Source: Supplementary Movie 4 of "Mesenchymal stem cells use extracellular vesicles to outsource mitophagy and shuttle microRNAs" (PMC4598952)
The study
The authors culture human bone marrow mesenchymal stem cells (MSCs), alone or with macrophages, and use live imaging and other assays to study how MSCs handle their mitochondria and how the two cell types interact.

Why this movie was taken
It follows living human MSCs cultured together with mouse macrophages (RAW 264.7 line, according to the related figure). Before co-culture, the MSCs were infected with a baculovirus encoding GFP targeted to mitochondria, so green marks mitochondria made visible in the MSCs; the macrophages were not given this label. Left panel: green fluorescence over a differential interference contrast (DIC) image, which appears to be displayed in red, so red here is probably cell shape and not a second marker. Right panel: the green channel alone in grey, apparently an enlargement of the white box at left. No clock or scale bar is visible in the frames seen; frame interval and total duration are not stated for this movie.

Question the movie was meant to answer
How do MSCs and macrophages behave towards each other in co-culture, and where are the GFP-labelled mitochondria over time?

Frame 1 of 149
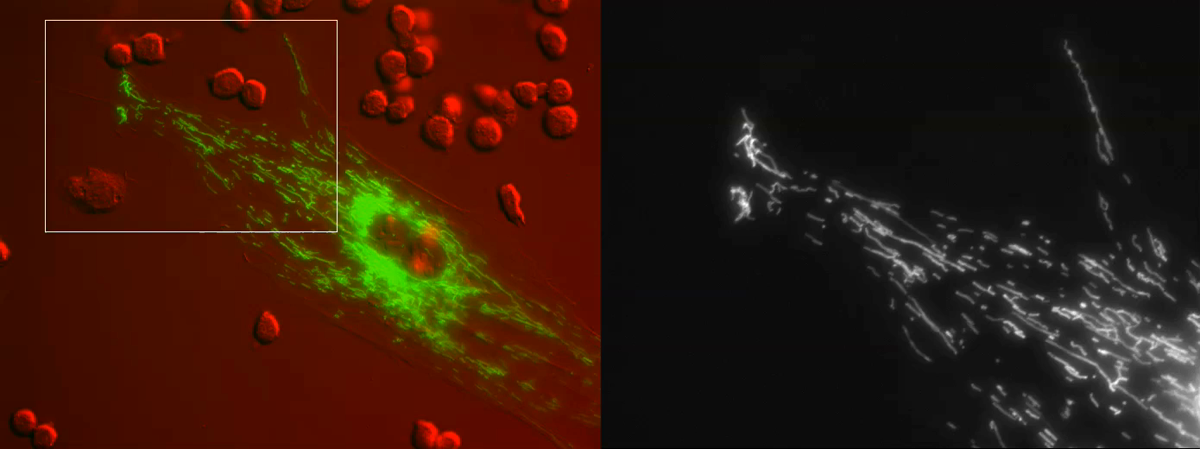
One human MSC spreads across the dish among many smaller, mostly rounded mouse macrophages, and GFP targeted to the mitochondrial matrix or membranes reports where the MSC's mitochondria lie. In spread cells generally, kinesin and dynein carry mitochondria along microtubules between the cell centre and the edge, while fusion and fission set their length. Macrophages sample their surroundings and engulf particles. Because only the MSC was labelled, GFP appearing in a macrophage would suggest it had received MSC material, though overlap of the two cells would have to be excluded.

At the start, the MSC keeps most of its mitochondria packed around two touching, rounded, mitochondria-poor areas that each hold nucleolus-like bodies, so this cell probably has two nuclei. Blurred bodies over them are probably macrophages still above the MSC. Other mitochondria extend outward as separate rods and long, occasionally branched threads aligned with the cell's axis, probably following microtubules. This mostly tubular form argues against wholesale fragmentation. Mitochondria also reach far into the periphery: two tangled clusters sit at the end of one extension, close to a pair of macrophages, and a thin file occupies a second, narrow process. Whether the clusters were delivered there or left behind as the edge retracted cannot be told from one frame. No macrophage clearly contains GFP. One flatter, ruffled cell near the extension, probably a spread macrophage, is also unlabelled.

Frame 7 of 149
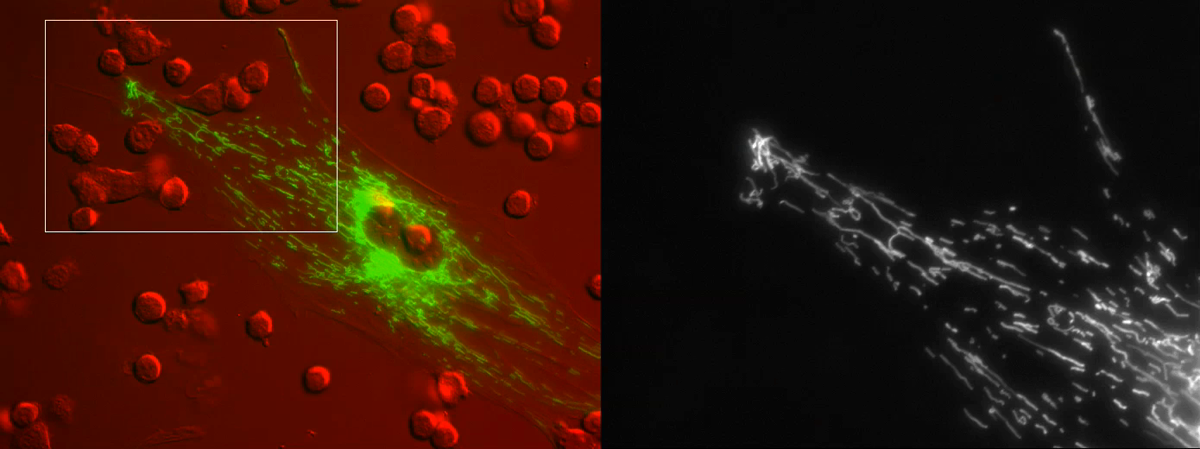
The macrophages are still arriving and attaching, while the MSC keeps reorganising its mitochondria. Blurred round cells appear above the focal plane, then more sharp ones are seen on the dish around the MSC, which suggests settling from suspension rather than division. Several near its extension flatten or elongate, as adhering macrophages do by actin-driven spreading. One rounded cell now lies over the MSC's nuclear region. The mixed signal beside it probably reflects overlap, and no macrophage clearly holds GFP.

In the MSC extension, the two mitochondrial clusters join through looping threads, then become one compact tuft with a small remnant, slightly nearer the cell body. Local transport, partial retraction of the tip, or both could do this. Behind it, aligned threads lengthen and regroup from frame to frame, consistent with transport and fusion–fission, though crossing tubules can mimic fusion. Mitochondria remain tubular, so macrophage arrival has not caused visible general fragmentation.

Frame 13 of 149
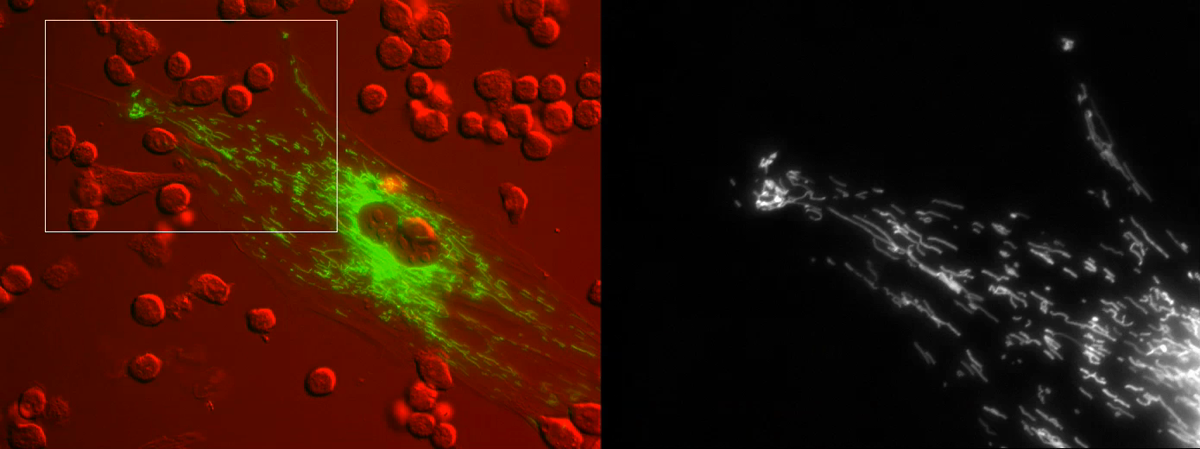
The MSC is redistributing its mitochondria within existing extensions. In the narrow process, the mitochondrial file first develops gaps, then leaves a compact piece alone at the far end, while the nearer part becomes longer, looping threads. Fission or pulling apart of end-to-end neighbours, followed by inward transport, could produce this; the isolated piece still appears to lie on the MSC process, so it is not evidence of transfer.

The tuft in the broader extension repeatedly loosens and compacts but stays near the tip, suggesting local retention, perhaps by tethering or crowded microtubule ends. Closer to the nuclei, several long threads give way to short rods lying side by side in bands, consistent with local fission and regrouping, although tubules remain.

Nearby macrophages continue flattening, and one extends a tapered process toward the MSC. The cell over one nucleus persists without clear internal GFP. The mixed-signal body moves from the bright perinuclear mitochondria toward the MSC's edge, where mitochondria are sparser, and its mixed signal weakens; this favours an unlabelled macrophage seen over MSC mitochondria.

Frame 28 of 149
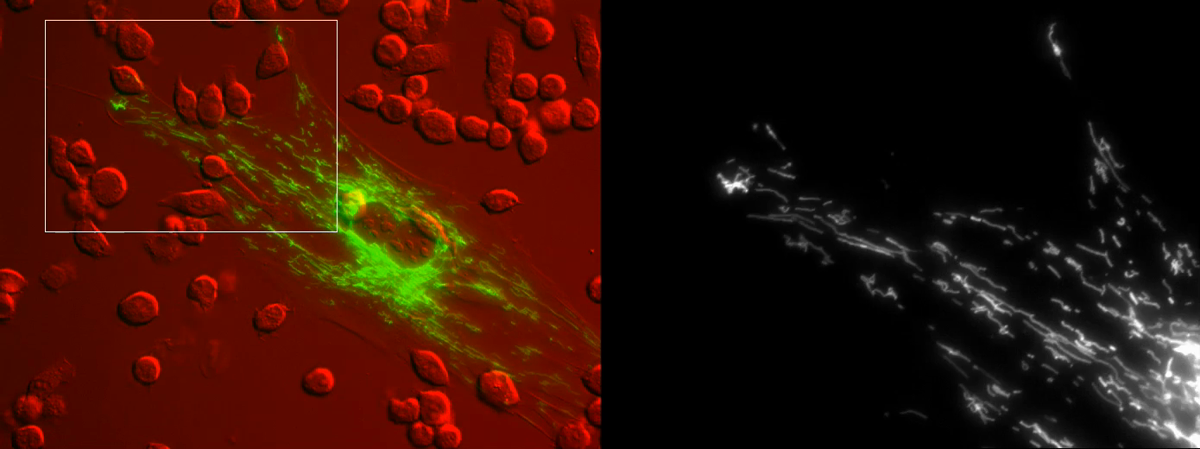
The MSC keeps remodelling a connected-looking mitochondrial network while macrophages crawl onto it. The short rods banded near its nuclei give way to long aligned threads, then short parallel rods and long threads appear again, so the earlier shortening was reversible, probably reflecting balanced fission, fusion and transport rather than progressive damage. The distal tuft is drawn into a line, recompacts, loosens and compacts again, ending slightly farther out. From it, a side strand of mitochondria reaches the edge of the macrophage at the tip by about frame 14, and by frame 28 faint bright specks overlap that cell's body. Close contact is clear; specks above, beneath or inside the macrophage cannot be told apart.

In the narrow process, the isolated piece is briefly linked to the nearer file by thin threads, then separated again. A macrophage has settled alongside, and its edge now overlaps the piece's inner end. The gap predates its arrival, so neither breakage by the macrophage nor transfer is shown.

Over the MSC nuclei, the macrophage flattens against the nuclear border. The mixed-signal body visits the MSC's edge, where it looks mostly unlabelled, then returns to the bright mitochondria and regains mixed signal, as overlap predicts. The broad, ruffled macrophage near the extension rounds into a large smooth sphere, as cells do when they enter mitosis or loosen their adhesion, while another trails a long process along the MSC.

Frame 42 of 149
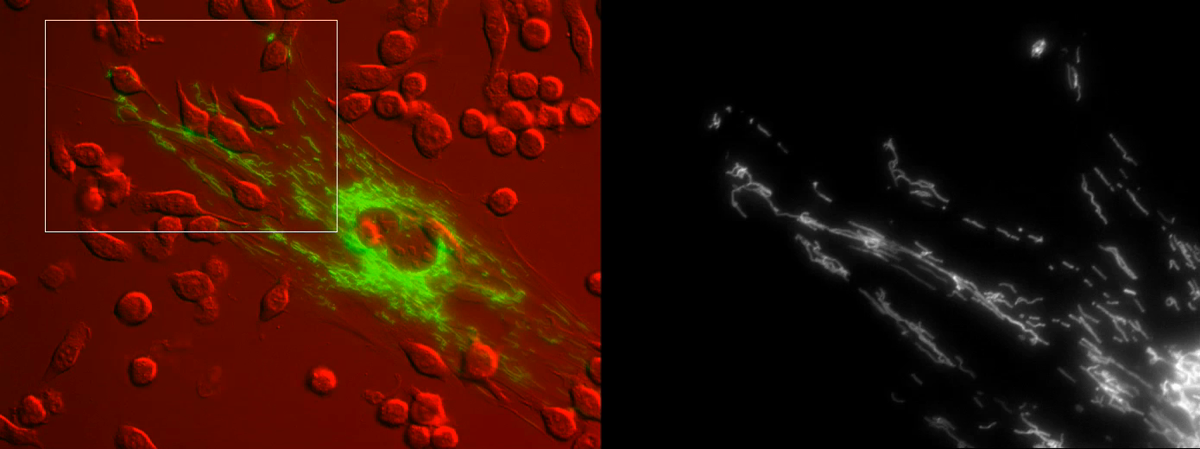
The MSC is sorting its mitochondria into separate lanes as macrophages crowd onto the broad extension. Scattered rods and threads gather into dense longitudinal bundles with mitochondria-poor gaps, some under or beside macrophages. Macrophages may be displacing cytoplasm or restricting usable microtubule tracks, but the MSC could also be rearranging its own cytoskeleton. The distal tuft opens into loops, then strings out toward the shaft and only partly regathers, so its retention is looser than I suggested. Some of its pieces reach the outer edge of the tip macrophage and stay there as a small separate group, on a thin process or in close contact with that cell.

In the narrow process, the isolated piece condenses into a persistent spot against one side of the macrophage, while the process's own threads run along the other side. A later thread advances outward, consistent with kinesin-driven transport, then shortens where it overlaps that cell; uptake of the spot remains unproven.

The mixed signal beside the nuclei largely resolves: as that macrophage moves over the mitochondria-poor nuclear area, its body shows no clear GFP, supporting overlap. Likewise, a macrophage crossing the extension briefly coincides with GFP, then appears clear.

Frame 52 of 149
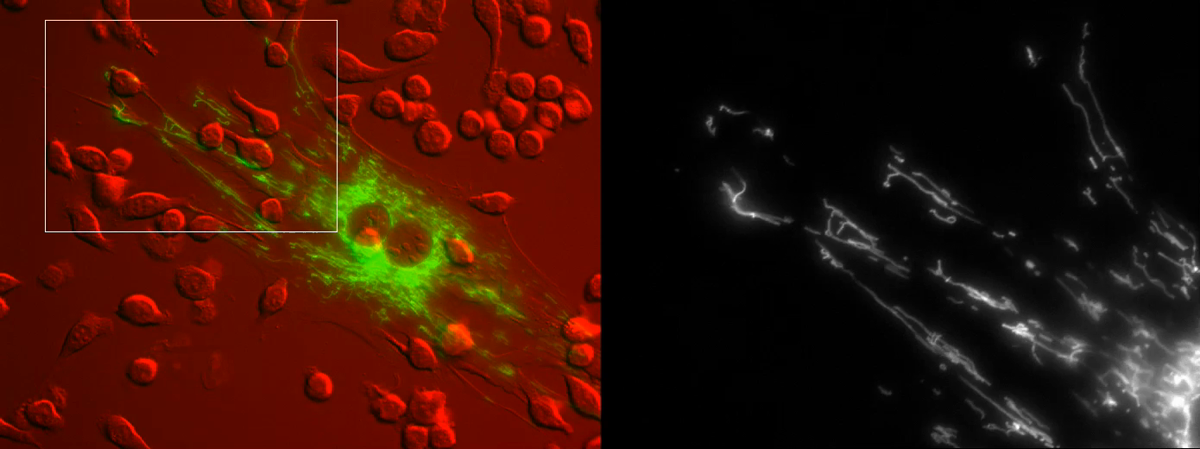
The MSC is remodelling its mitochondria around macrophages that stay mobile on its surface. Its two nuclei, touching until now, move slightly apart and mitochondria fill the groove as a bridge, so both stand out as separate mitochondria-poor areas. The macrophage flattened on the nuclear border rounds up and moves aside without clear GFP, again favouring overlap over uptake.

In the broad extension, the longitudinal bundle first tightens, then divides into compact clumps and a separate file of long threads, leaving a short gap behind the tip tuft; local fission and transport probably contribute. The tip macrophage now sits across a thin process that runs back to the extension's shaft. MSC threads enter the process on one side, and small mitochondria keep an arc along the cell's outer edge, so they probably still lie in an MSC process passing by or beneath it.

In the narrow process, the compact spot shrinks and falls to about 60% of its frame 45 brightness by frame 51, while nearby threads do not dim and new long ones reach beyond it. Outward transport therefore remains possible. The spot's selective fading could mean defocus, dispersal or uptake by the macrophage it touches; its fate is unresolved.

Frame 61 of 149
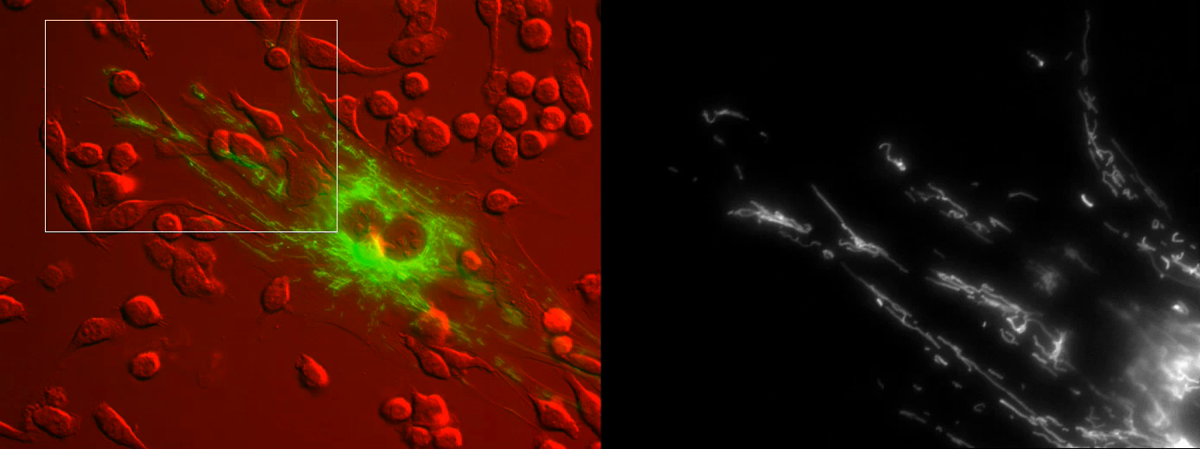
A macrophage flattens across the base of the MSC's broad extension, and mitochondria part around it. A small rounded cell there merges with a thin, ruffle-edged sheet by about frame 58, and by frame 60 a single flat, nucleated macrophage fills the gap between extension and perinuclear pool. Over the same frames, mitochondria in this gap thin to a faint thread and then largely vanish, and the inner end of the longitudinal bundle gathers into a knot, which reopens into loops. Perinuclear mitochondria along the sheet's leading edge blur while those farther out stay sharp, so the macrophage probably displaces or lifts MSC cytoplasm as it spreads.

Farther out, threads briefly bridge the earlier gap to the tip tuft, then part, leaving it stretched along the axis, so that separation was reversible. At the base of the narrow process, long threads give way to curved rods and small loops, suggesting local fission. The compact spot persists as a faint short rod at the end of a thin strand joined to the macrophage, at about a third of its frame 45 brightness, while nearby threads stay bright. GFP is quenched when mitochondria reach lysosomes [PMC6961211], so uptake is one explanation; defocus or dispersal are others.

Beside the nuclei, the mixed signal shifts onto the mitochondrial bridge, fitting a macrophage moving across it. The tip macrophage shows no clear internal GFP.

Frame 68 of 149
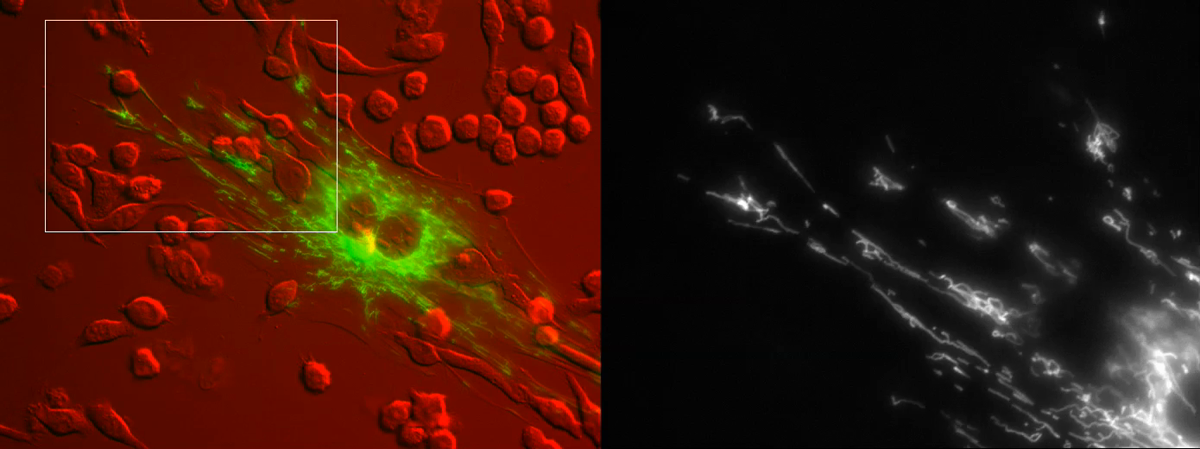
The macrophage that flattened at the base of the broad extension stays there, and the MSC's mitochondria rearrange around it. The gap deepens into an oval void matching this flat cell, while the inner knot disappears, the bundle ends farther out, and nearby threads skirt the cell before breaking into short clumps. This strengthens the displacement idea: the macrophage probably presses into, lifts or thins the MSC cytoplasm, although the MSC may also be rerouting its tracks. The macrophage contains no clear GFP.

In the narrow process, the long file collapses into a tangled tuft beside an elongating macrophage, leaving a lone spot far out. Retraction of the process or inward transport could do this. The older compact rod, held at the edge of its macrophage, fades until it is no longer distinct, without visibly returning to the process; loss of focus, dispersal or uptake remain possible.

Near that process's base, a bright rod bends, curls into a ring, then abuts a long thread, possibly fusing. At the tip, a thread detaches and slides outward, so outward transport continues.

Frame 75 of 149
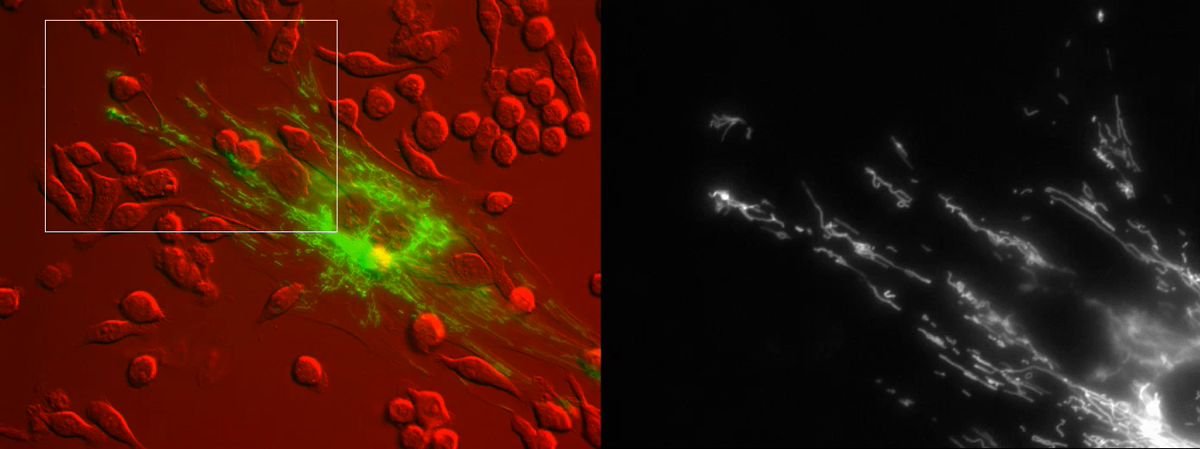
The MSC is rebuilding long mitochondrial files around the macrophage lodged at the base of its broad extension. The mitochondria-poor void persists, but along its outer flank separate clumps join into a continuous-looking file, from which a faint, blurred thread reaches toward the perinuclear pool. The blur probably places that thread at another height, so some MSC cytoplasm may pass over or under the macrophage: the void would be a partial barrier rather than a severed connection. On the other side of the nuclei, the macrophage that had rounded up and moved aside also spreads into a large flat sheet with a visible nucleus, and that area holds few sharp mitochondria.

At the base of the narrow process, the bright ring first separates from its thread, then long parallel tubules extend outward past it, and it can no longer be followed. Farther out, the tangled tuft opens into straighter threads as the neighbouring macrophage moves away, so its collapse was reversible; outward transport, with fusion or re-extension of the process, could explain both. The lone distal spot remains.

At the tip, the thread between the small cluster beside the macrophage and the shaft disappears, isolating that cluster, although the thin process linking them stays visible. The perinuclear mixed signal slides along the nuclear border and rounds up, still ambiguous. Transfer remains unproven.

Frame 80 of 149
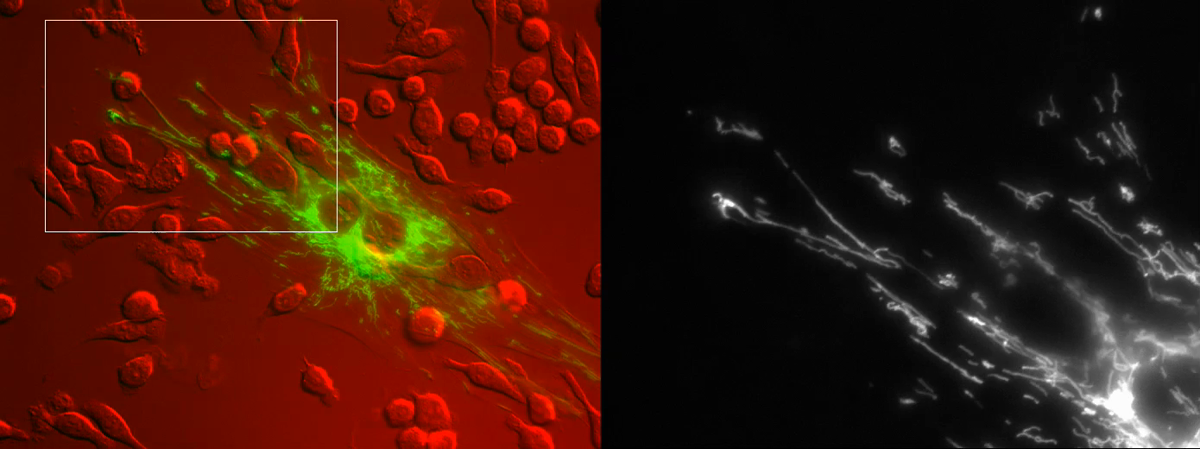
The MSC re-establishes mitochondrial continuity around the macrophage at the base of its broad extension. A tongue of blurred mitochondria grows outward from the perinuclear pool, and by the end it meets the outer file, rimming the void. This band now runs between two mitochondria-poor areas that match neighbouring macrophages. They probably confine MSC cytoplasm to a raised ridge, supporting the partial-barrier idea.

Toward the tip, the tuft compacts, then opens and joins the shaft through a long thread. Another long, straight thread extends toward the small cluster beside the tip macrophage, after faint fragments appear along the same path. Its isolation was therefore not complete: a narrow MSC process probably persists there, though a macrophage process lies close by.

At the base of the narrow process, the outer end of the paired tubules detaches as a small branched piece, consistent with fission. The perinuclear mixed signal shrinks to a thin crescent without a clearly GFP-containing macrophage emerging, again favouring overlap over uptake.

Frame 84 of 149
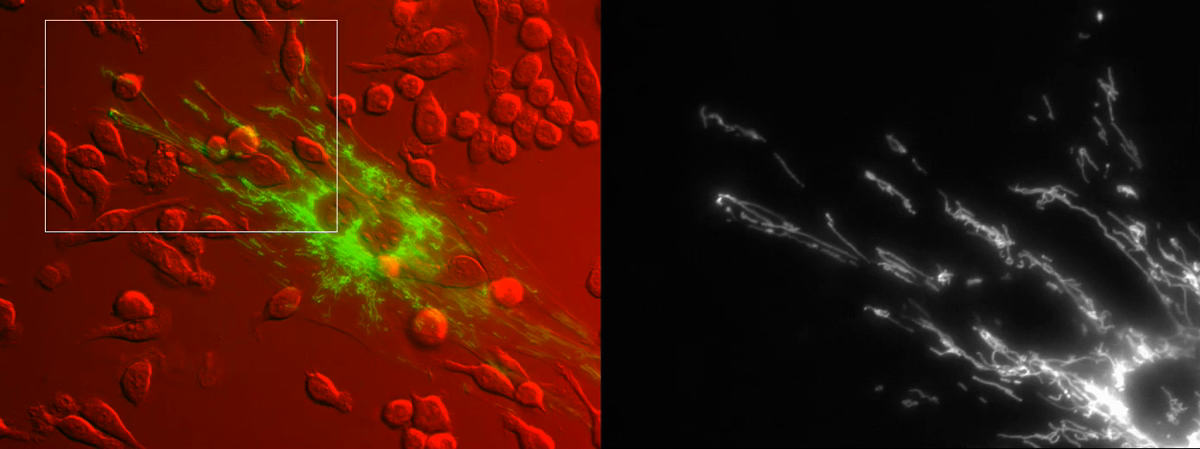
The MSC keeps its mitochondrial network fluid, breaking one link while remaking others. At the base of the narrow process, the branched piece lines up with the paired tubules as one continuous-looking thread, so its detachment was probably reversed by fusion, though close end-to-end contact could look the same. Farther out, separate rods give way to a long thread. Conversely, the straight thread leading to the small tip cluster breaks up, and the main tip tuft opens into long parallel threads.

Around the lodged macrophage, the blurred tongue resolves into sharp threads while the void persists. Its mitochondria may have come nearer the dish, or focus shifted, so a fixed raised ridge is less certain.

The perinuclear crescent thickens into a rounded mixed-signal body, so its shrinking was not loss; a macrophage changing shape over the MSC remains plausible. Over the extension, a rounded macrophage gains bright stripes that line up with threads leaving it on either side, as expected if MSC mitochondria are seen through it. A smaller neighbour overlies a compact bright clump that keeps its place while the cell shifts slightly; this also favours overlap, and transfer remains unproven.

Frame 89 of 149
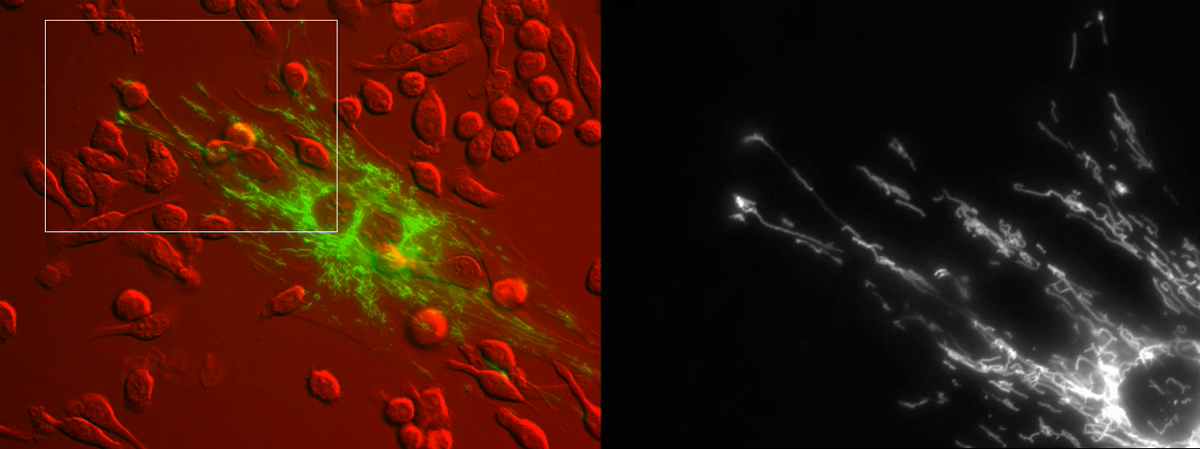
The MSC is still transporting mitochondria into its distant processes, even past macrophages. In the narrow process, a short mitochondrion elongates and advances outward over successive frames until it nears the lone distal spot, while the neighbouring macrophage rounds up. This directed movement suggests usable tracks, probably kinesin-driven transport along microtubules, and means the spot is not cut off.

In the broad extension, parallel threads in the main tip tuft collapse into a compact mass with a trailing thread, leaving a gap behind. Nearby, the fragmented path to the small tip cluster becomes a long, thin thread joining the shaft, so that break was also reversible.

The perinuclear macrophage sends a lobe over the nuclear edge; this part lacks clear GFP, whereas its portion over mitochondria stays mixed, further supporting overlap. Over the extension, the bright clump within a small macrophage's outline stays compact for several frames, then loosens into a small curl. It has barely moved since about frame 78, although the macrophage has shifted by roughly a quarter of its width, so it is probably an MSC mitochondrial group overlain by the cell. Uptake is not excluded, and transfer remains unproven.

